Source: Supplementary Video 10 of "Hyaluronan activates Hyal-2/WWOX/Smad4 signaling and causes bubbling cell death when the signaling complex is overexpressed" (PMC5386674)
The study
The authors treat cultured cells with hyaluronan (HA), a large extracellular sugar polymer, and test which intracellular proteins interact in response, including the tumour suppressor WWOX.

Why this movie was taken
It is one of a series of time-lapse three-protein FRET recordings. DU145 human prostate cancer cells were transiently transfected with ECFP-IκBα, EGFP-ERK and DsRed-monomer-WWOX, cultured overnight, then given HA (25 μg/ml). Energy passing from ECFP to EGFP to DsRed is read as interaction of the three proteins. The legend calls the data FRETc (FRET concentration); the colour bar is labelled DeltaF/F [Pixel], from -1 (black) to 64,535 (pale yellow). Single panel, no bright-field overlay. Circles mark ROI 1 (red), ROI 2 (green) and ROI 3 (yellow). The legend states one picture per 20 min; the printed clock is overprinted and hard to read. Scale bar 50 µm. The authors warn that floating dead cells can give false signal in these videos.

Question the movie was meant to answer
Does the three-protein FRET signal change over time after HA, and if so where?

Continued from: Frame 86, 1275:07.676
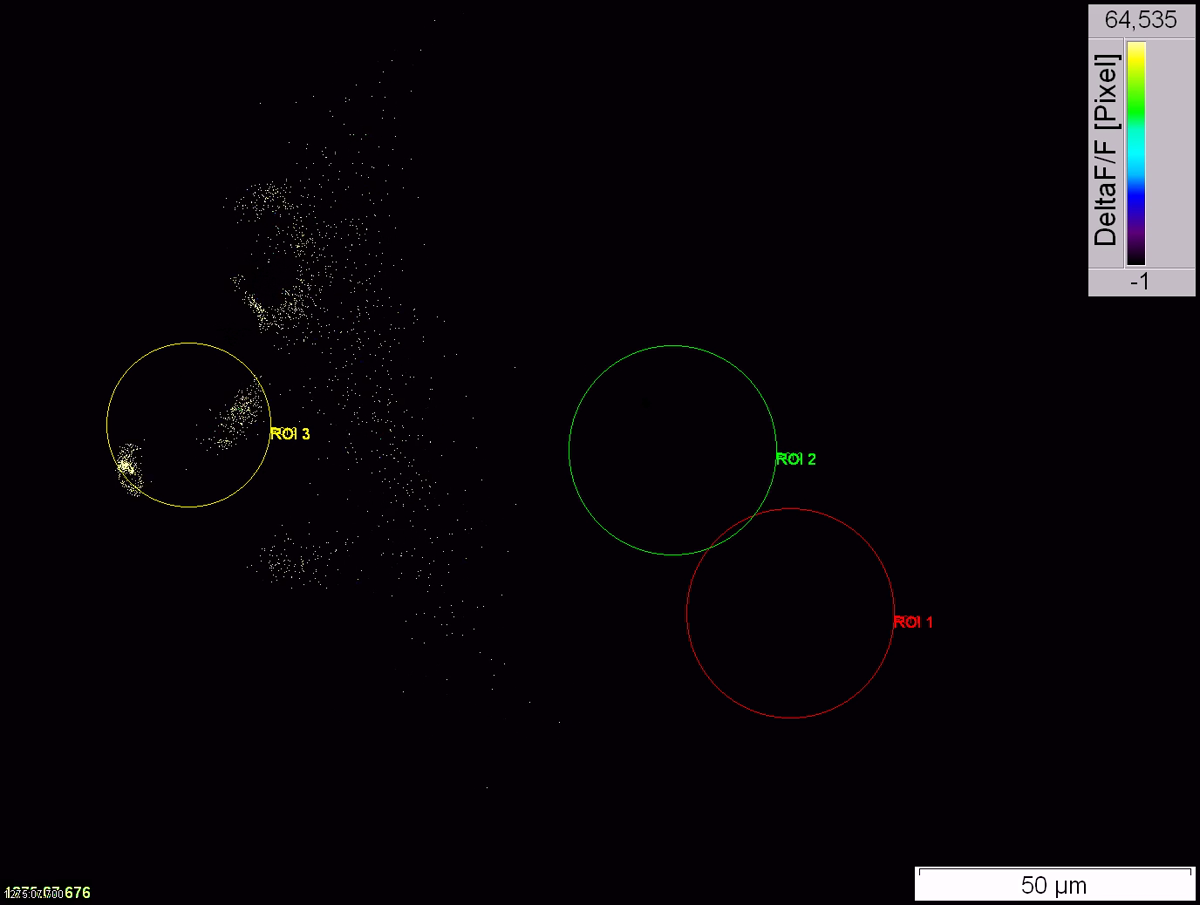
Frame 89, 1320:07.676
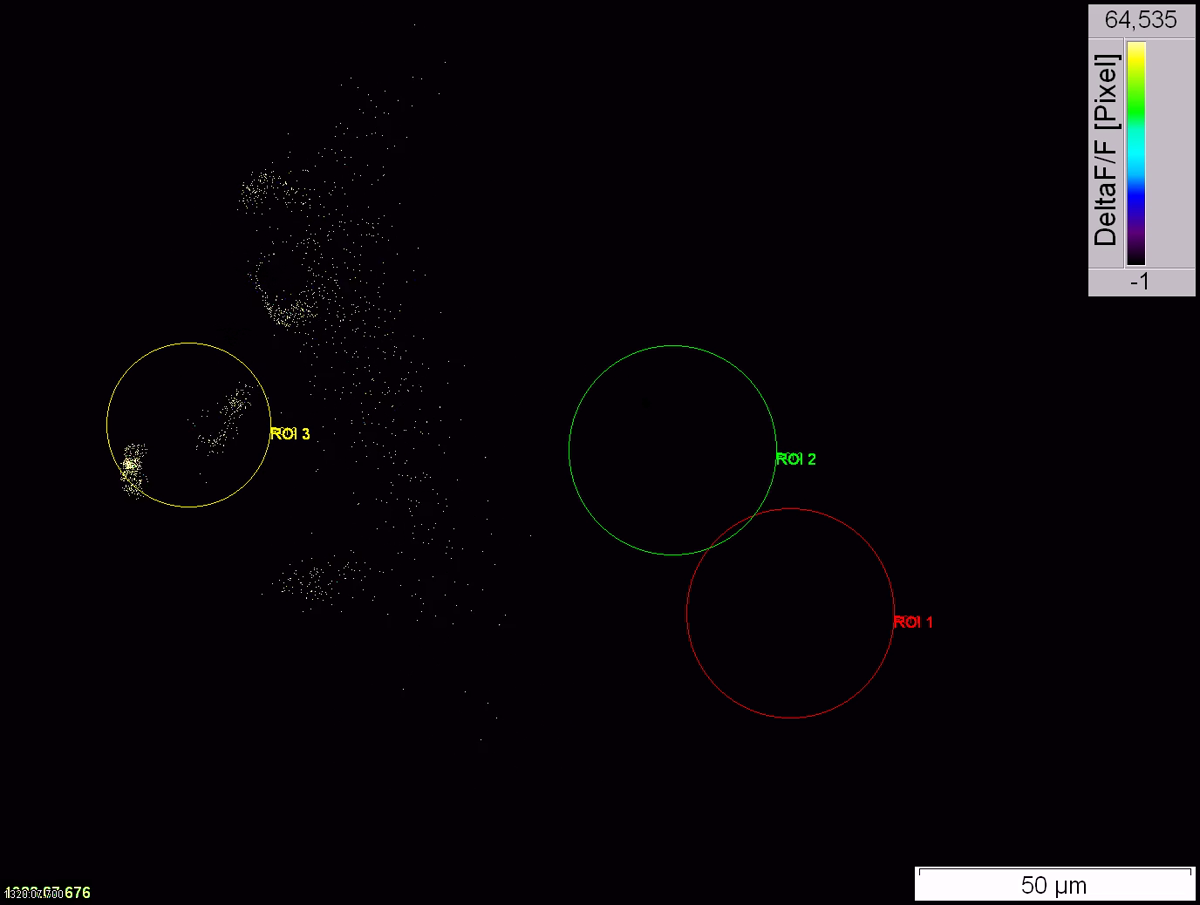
The cells keep changing shape while the IκBα–ERK–WWOX signal is redistributed, with no shared gain. Beside ROI 3, the hook closed into a thin-walled loop around a round dark centre about 10 µm wide, suggesting cytoplasm around a nucleus or large vacuole. The loop moved steadily about 4 µm toward the long territory, while the cap stayed put and lost most of its link to it. This independent movement tips me toward two neighbouring cells, although one cell with a stretched, dim bridge remains possible.

The body in ROI 3 gained signal to 1305 min, then returned to its 1275 min level without leaving its place, and its outer-edge focus was present at every step. This steadiness, unlike the earlier on-and-off focus, supports an attached, contracted cell or a site of lasting association. The patch at ROI 3's edge narrowed into a thin bent strip and lost about 40% of its signal, nearly all in the last step. The long territory also thinned then, so a general dip in detection may contribute alongside cell thinning.

The lower cluster stretched and shifted about 6 µm toward the long territory, also mostly in that step, leaving shuttling cell or loose debris unresolved. ROIs 1 and 2 remain empty.

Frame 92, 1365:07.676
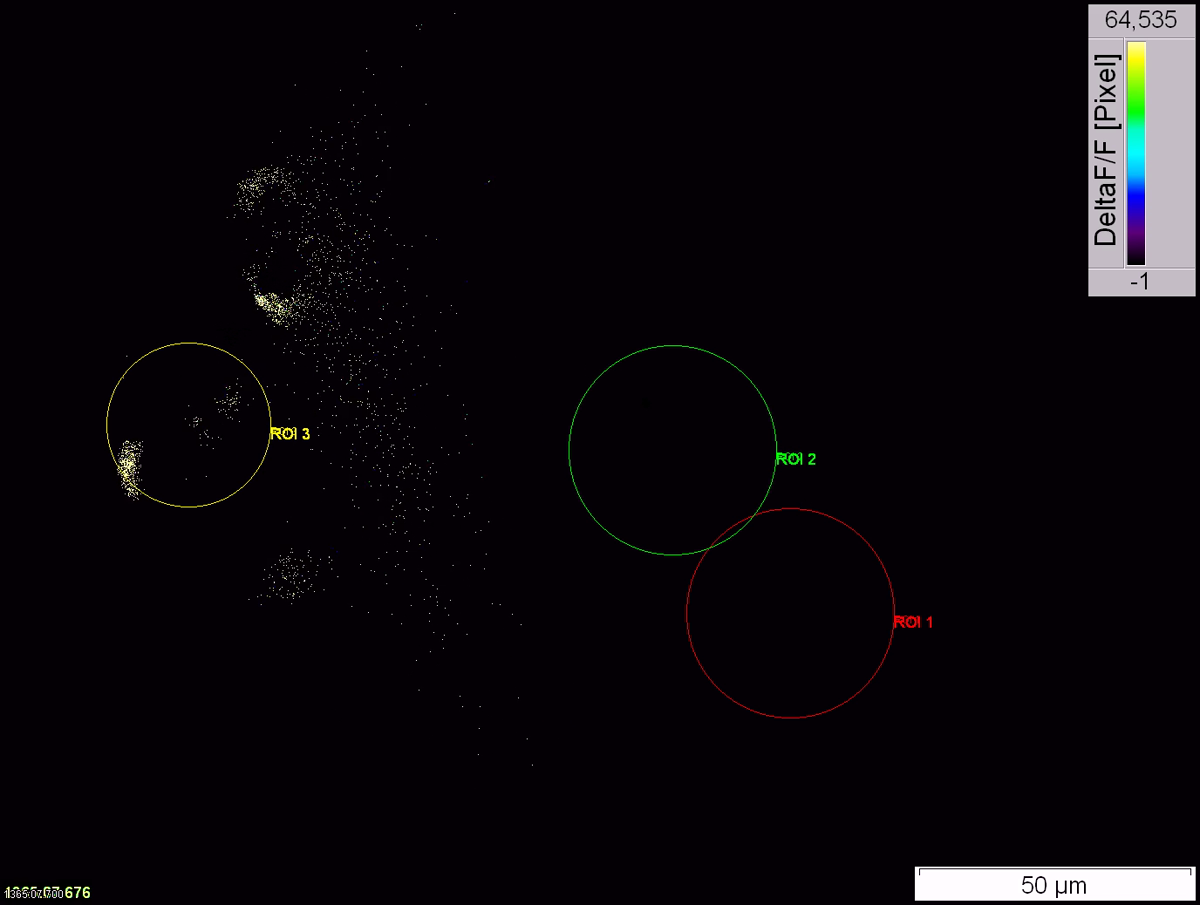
The cells shift their IκBα–ERK–WWOX signal toward two local margins while a neighbour loses it. Beside ROI 3, the loop's lower outer wall condensed step by step into a dense arc about 7 µm long, while its upper outer wall stayed thin and gapped around the dark centre. Cytoplasm thickening on one side of a nucleus or vacuole could do this, as could local complex formation; a dense arc formed here by 1170 min and dispersed. Signal again fills the inner side between cap and loop, which weakens my lean toward two cells.

The body in ROI 3 became more evenly dense along its 10 µm length without moving, suggesting an attached, contracted cell. The strip across the ROI broke into two sparse remnants, mostly in the last step. Because the long territory did not thin then, a general detection dip cannot explain this; the cell or protrusion probably thinned, left focus or lost association.

The lower cluster rounded up and moved back about 4 µm, another reversal. ROIs 1 and 2 remain empty.

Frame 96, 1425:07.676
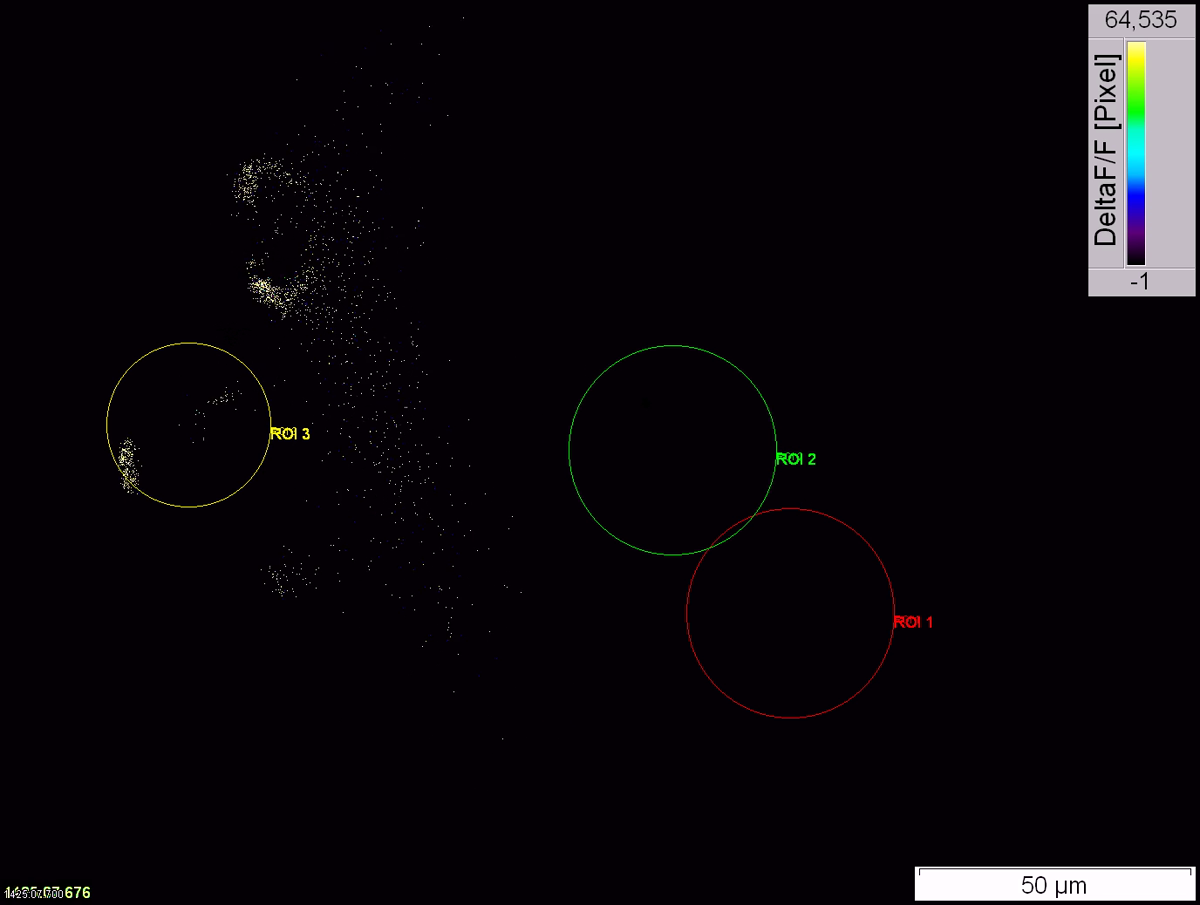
The cell beside ROI 3 holds its IκBα–ERK–WWOX signal at one margin while its neighbours weaken. The dense lower outer arc stays visible at every step and moves about 2–3 µm toward the cap, so it looks more stable than a brief flash. Cytoplasm kept thick on one side of a nucleus or vacuole would do this, as would lasting local association. The cap thickens along its outer side, while the dark centre's upper outer wall shrinks to a short stub, leaving it open outward; one cell or two remains unresolved.

The strip across ROI 3 partly rejoined by 1395 min, then thinned again by 1425 min. This recovery weakens my suggestion of steady loss and favours a thin structure near the detection limit. The body in ROI 3 stayed in place but lost nearly half of its signal, part of it by 1395 min and the rest in the last step. The arc kept most of its signal over the same time, so a general dip in detection cannot explain the whole loss; the body may be thinning, leaving focus, dying or losing association. The lower cluster also became sparser, the long territory shows no lasting gain, and ROIs 1 and 2 remain empty.

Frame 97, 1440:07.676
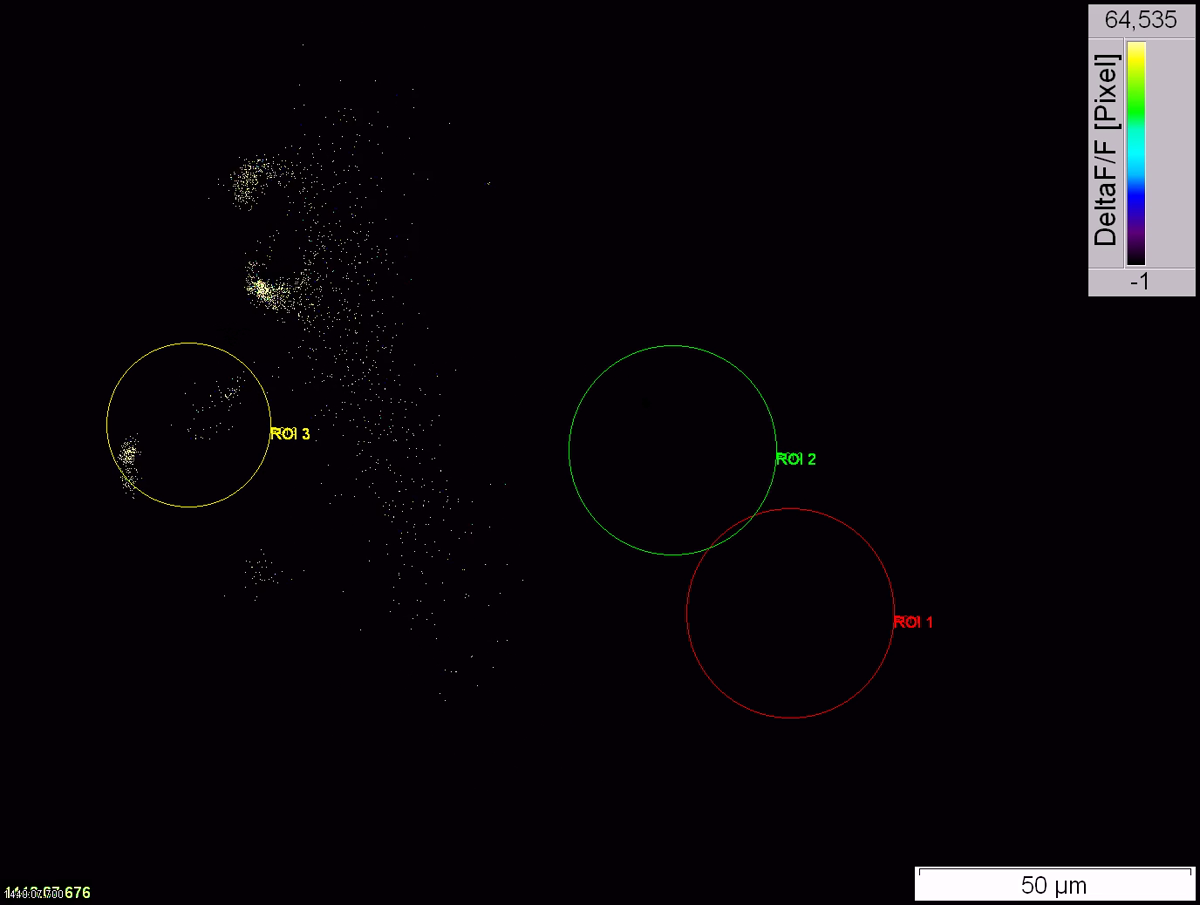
The cell beside ROI 3 keeps its strongest IκBα–ERK–WWOX signal at the same lower outer margin, now for a further 15 min. The arc's outer corner became denser while its inner part broadened toward the long territory. This persistence supports cytoplasm kept thick on one side of a nucleus or vacuole, or lasting local association. The cap barely moved and the dark centre remains open outward, so one cell or two is still unresolved.

The strip across ROI 3 widened into a sparse, broken outline around a dark interior. This fits a thin cell spreading near the detection limit better than a narrow protrusion, though so few specks could be flicker. The body in ROI 3 stayed put but lost signal from its lower half, so its earlier even density did not last.

The lower cluster thinned and shifted about 4 µm away from the long territory, another reversal. The long territory shows no clear gain, and ROIs 1 and 2 remain empty.

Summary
DU145 cells carried tagged IκBα, an NF-κB inhibitor, the kinase ERK and the tumour suppressor WWOX. FRET along the chain of tags needs them within about 10 nm, so it could report a shared complex, although overexpression or bleed-through can mimic one. Signal was sparse at the start and almost absent at 15–30 min. In one step at 45 min a territory over 100 µm long became denser, then flickered without sustained gain; the tags-only and mutant-WWOX recordings show a similar early jump, so this step probably reflects signal calculation or display. Stronger changes were local and late. Beside ROI 3, a cluster brightened until about 600 min and opened into a ring from 630 min. It then repeatedly opened, closed and shifted signal between its margins, ending with a dense outer arc (1365–1440 min). In ROI 3, a focus appeared by 540 min and became an attached-looking body; a patch entered from the edge, nearly tripled between 1095 and 1140 min, stayed near that level until about 1305 min, then thinned. A lower cluster shuttled as a cell or loose debris might. Cell shape and thickness could explain much of this redistribution.

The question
The signal changes over time, but the movie gives no evidence that HA brings the three proteins together. ROI 3 rises unevenly from about 525 min, peaks near 1290 min and loses more than half by 1425–1440 min. ROIs 1 and 2 stay essentially empty, and the dense flashes at ROI 2's edge (180–195 min) and below the long territory (525 min) last 30 min or less, like floating debris. The tags-only recording (matched by file order) shows as much scattered signal or more, with a similar ring and dense edge, so such patterns do not need the three proteins. The probable legend says "No signaling occurred", and a later paper from the group says HA did not induce this complex, whereas phorbol ester with ionophore did in COS7 cells [PMC5864757]. This movie has no untreated comparison, donor or acceptor channel, or bright-field view. The printed clock advances 15 min per picture, against the legend's 20.

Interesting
1. Signal beside ROI 3 surrounds a dark centre about 10 µm wide and often concentrates at the outer margin. It may mark cytoplasm around a nucleus, or two cells bordering a gap; the outline of about 35 µm is longer than the 15–20 µm rounded cells seen in another recording's bright-field view. Confidence is moderate for the pattern, low for its cause. Nuclear and membrane dyes, with acceptor photobleaching, would test this.

2. The intense focus in ROI 3 comes and goes at the same outer edge (1065, 1110 and 1170 min), then persists from about 1230 to 1395 min before weakening. A fixed structure may change association, thickness or focal height. Confidence is good for recurrence, low for mechanism. Faster z-stacks with a viability dye and a volume marker would separate these.

3. Neighbours diverge: between 1320 and 1440 min the arc beside ROI 3 more than doubles its signal, while the patch in ROI 3, already falling from 1305 min, loses about three quarters overall. Cells may differ in expression, HA receptors or health. Confidence is moderate that they differ, low on why. Single-cell tag levels, CD44 and Hyal-2 staining, and vehicle and binding-deficient WWOX controls would help.

